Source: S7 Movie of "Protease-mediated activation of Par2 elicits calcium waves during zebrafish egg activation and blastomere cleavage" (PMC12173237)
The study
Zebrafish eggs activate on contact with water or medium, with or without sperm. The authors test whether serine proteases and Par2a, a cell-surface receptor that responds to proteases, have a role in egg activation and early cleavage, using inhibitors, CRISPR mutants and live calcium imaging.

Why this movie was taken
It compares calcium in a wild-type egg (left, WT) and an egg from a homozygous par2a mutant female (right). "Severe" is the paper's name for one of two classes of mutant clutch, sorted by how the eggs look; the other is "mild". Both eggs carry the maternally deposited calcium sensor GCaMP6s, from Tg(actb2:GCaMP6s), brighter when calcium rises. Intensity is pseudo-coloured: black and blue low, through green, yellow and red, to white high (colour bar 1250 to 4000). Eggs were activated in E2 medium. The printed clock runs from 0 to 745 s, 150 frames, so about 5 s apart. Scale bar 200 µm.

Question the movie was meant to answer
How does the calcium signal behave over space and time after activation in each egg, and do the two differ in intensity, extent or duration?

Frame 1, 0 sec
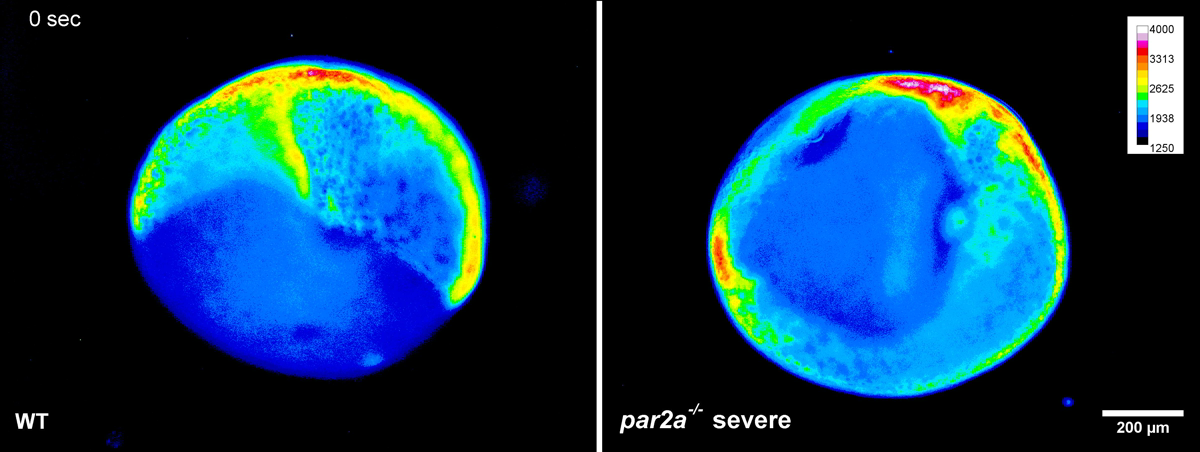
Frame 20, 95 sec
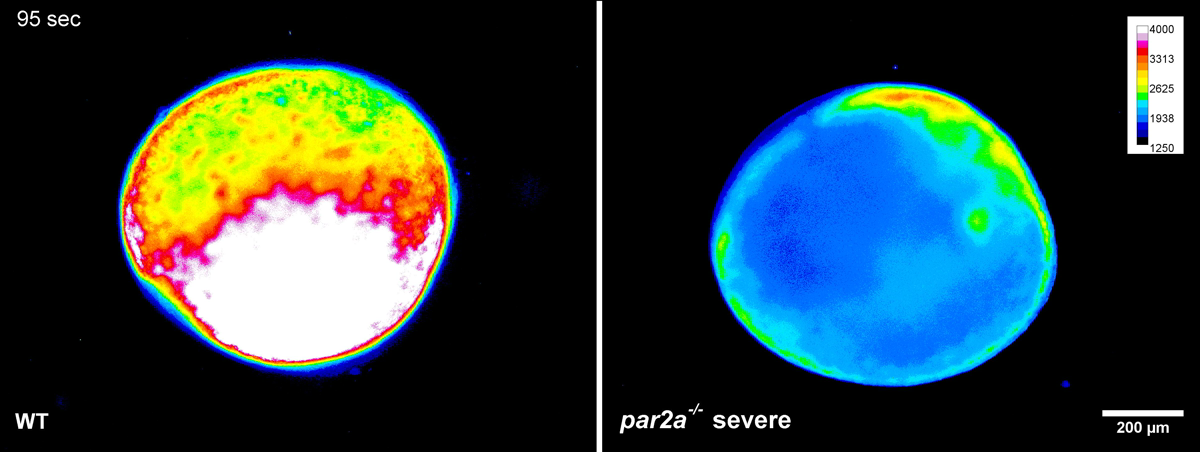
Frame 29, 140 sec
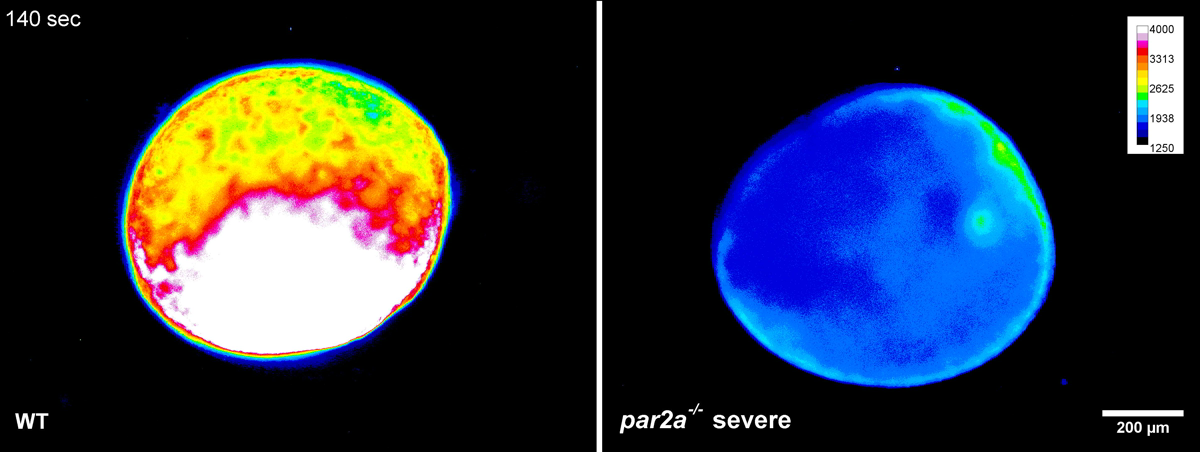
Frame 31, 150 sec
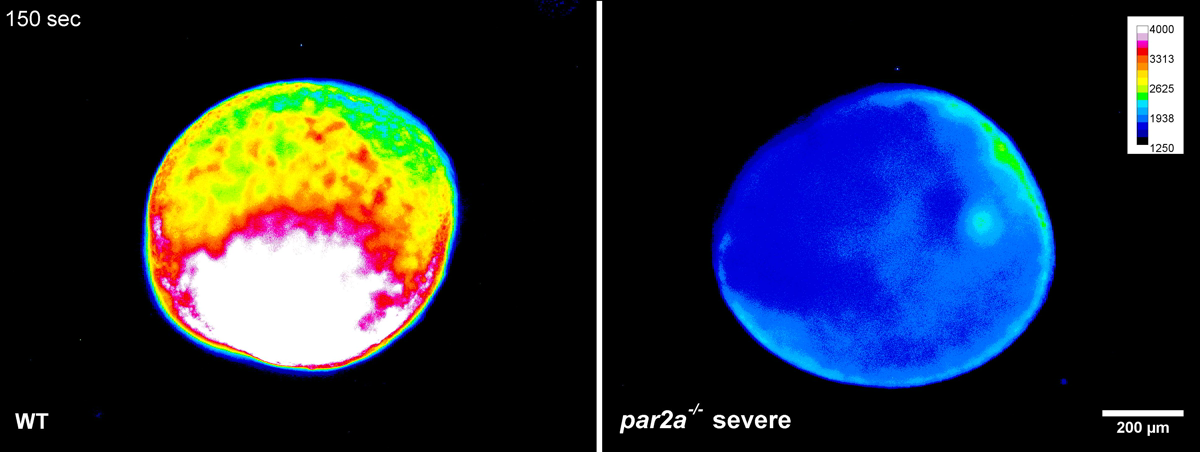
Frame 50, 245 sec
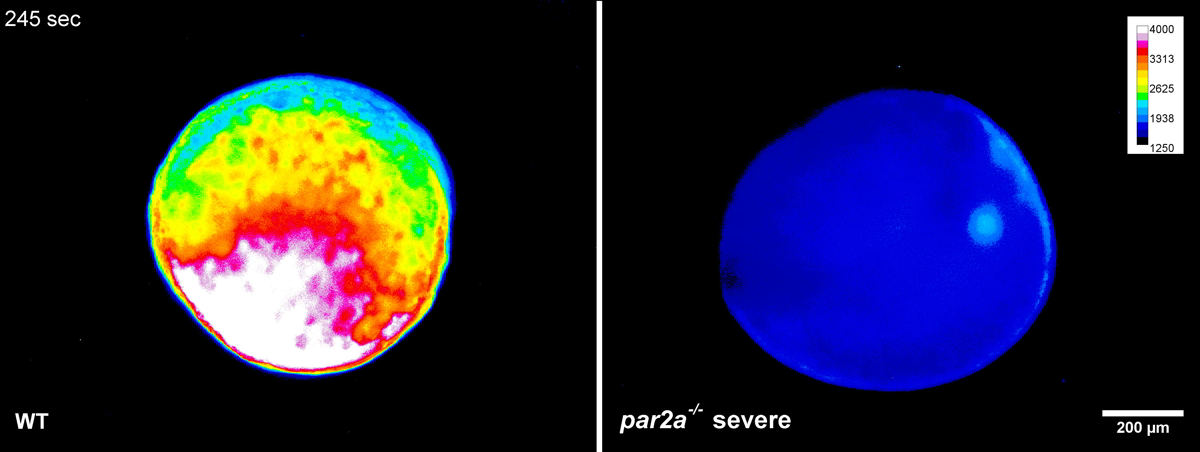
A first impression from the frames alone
The mutant's round focus may be an ignition site that fires but fails to recruit its neighbours. Seen: the focus brightens within the first 15 to 20 s, at about the time the wild-type foci ignite. It lies just beyond a tongue of raised cortex at the edge of a granular patch. In wild type at 20 s, a small round spot also sits just below a similar tongue, and that area is part of the saturating wave by 40 s. The mutant focus never spreads, stays compact, and outlasts its surroundings until about 340 to 360 s. Inference: both could be the same kind of excitable site, with release starting in the mutant but failing to propagate. Alternatives are a thick pocket of cytoplasm, the cortex beneath the micropyle, or an abnormal inclusion of the severe class.

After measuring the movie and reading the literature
Mutant's bright spot may be a normal landmark
A small round bright spot in one mutant fish egg flares without spreading, but three normal eggs also carry a spot of about the same size (two of them before activation), so it may be a standing part of the egg, not a wave-starting site that failed.

The round focus in this one severe par2a mutant egg is real. From 5 s on it is the clearest compact peak in the egg interior at every frame tested. It flares over 10-15 s, keeps a half-radius of 20-35 µm, and is separated from the descending tongue by a dip that never fills. Two details change. It is already above its flanking ring in the first frame, though then it ranks only third in the strict search, and it does not vanish near 350 s. It remains as a dim round body to the last frame.

The decisive tests cannot be run. They are brightfield or DNA staining of the same egg, a calcium-insensitive reference, and pre-activation frames of a severe egg. What follows is therefore a comparison of appearance.

The failed-ignition reading is not supported by that comparison. In S1, both wild-type eggs filmed before activation carry one compact spot of about the same size while calcium is at rest. In S2, the one E2 control shows a round spot beside a granular patch and tongue. It starts no wave; its surroundings rise until its contrast is almost gone. The true wild-type foci of this movie look different: several patches in smooth cortex that grow and merge within 25 s. I give a standing landmark with a brief calcium rise about 60%. Animal-pole cytoplasm is a guess: activated wild-type eggs send cytoplasm towards the micropyle.

Several results count against me. The mutant focus gains contrast (221 to 553 in 10 s) while the S2 spot loses it (258 to 28), so the two do not behave alike. The S1 spots cannot be followed through activation. The S2 spot is not the strongest peak of its egg. The steady core/ring ratio holds only for some assumed backgrounds. Neither S10 severe egg shows the focus, though filming there starts at 240 s. In all, the spot is in 1 of 3 severe eggs and 3 wild-type eggs; six other eggs lack it, and eggs are unoriented. A failed ignition site keeps about 20%, and an excitable landmark is not excluded.

Seen: a standing spot and an early local brightening that stays local. Untested: identity, cause, and whether calcium there exceeds that of nearby cortex. Filming began about 30 s after exposure, so timing between eggs is unreliable.

The paper already states that mutants show an initial focus or puff that fails to propagate, citing this movie, and the spot is visible but unlabelled in Fig 3A. What remains new is small: the spot's presence from the first frame and its lookalikes in normal eggs.

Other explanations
1. Failed ignition site (first reader), about 20%. For: true early flare, compact, an unfilled gap to the tongue. Unlike the S2 spot, it gains contrast. Against: present from frame 1; the S2 lookalike starts no wave; the wild-type foci are several patches in smooth cortex that enlarge. A landmark that is also excitable would combine this with the best explanation; that is not excluded.
2. Abnormal inclusion of the severe egg, about 10%. For: 1 of 3 severe eggs, and behaviour unlike the S2 spot. Against: same-sized spot in 3 wild-type eggs.
3. Thickness or sensor pool with no extra calcium, about 5% as the whole account. For: resting S1 spots. Against: contrast more than doubles in a nearly still egg.
4. Extracellular body or micropylar-cell remnant, about 5%. For: round body at the rim late. Against: early flare.
5. Focus artefact. The apparent refocus follows the flare, so it is not its cause; a smaller focus change inside frames 1-4 cannot be fully excluded (texture there 21.8 to 30.5).

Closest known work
- PMC12173237 (source, opened): the nearest. Same: initial focus or puff that does not propagate in par2a mutants, citing this movie. Left as new: this particular round spot is standing from frame 1, and same-sized spots are present in 3 wild-type eggs, 2 of them before activation.
- PMC6334976 (opened, passages). Zebrafish Taz and the micropyle: a cytoplasmic extension towards the micropyle on activation in wild type (n = 162). Same: one local landmark in normal eggs. Differs: no calcium imaging in the passages read, and it appears on activation, whereas the S1 spots precede it.
- PMC12176225 (opened, passages). Commentary on the source; no such spot in them.
- PMC12530800 (opened, passages). Sperm at the zebrafish micropyle; no egg calcium focus in them.
- Lee, Webb and Miller 1999 (classic zebrafish activation wave): seen only as a citation, not read. Five literature searches, open-access titles and abstracts only.

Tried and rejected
- Frame 1 tracker position in a check locked onto the granular patch; redone in a check.
- Egg drift as cause of brightening: rejected.
- "Left rim" ROI in a check fell off the egg; discarded.
- Irregular patch in the IP3-injected S10 egg and central patches in the KCl egg: several and irregular, late frames; not counted.
- Diffuse glow in the aprotinin egg: spreading front.
- Automated spot search in all eggs: finds the known cases (main mutant, both S1 eggs, S2 among the top three in frames 1-2), but also patchy peaks in other eggs (for example 154 in S10 KCl), so it does not by itself identify a landmark. S1 values are in colour-sum units and cannot be compared with the others.
- A background-free core/ring ratio: impossible, display clipped below 1250.

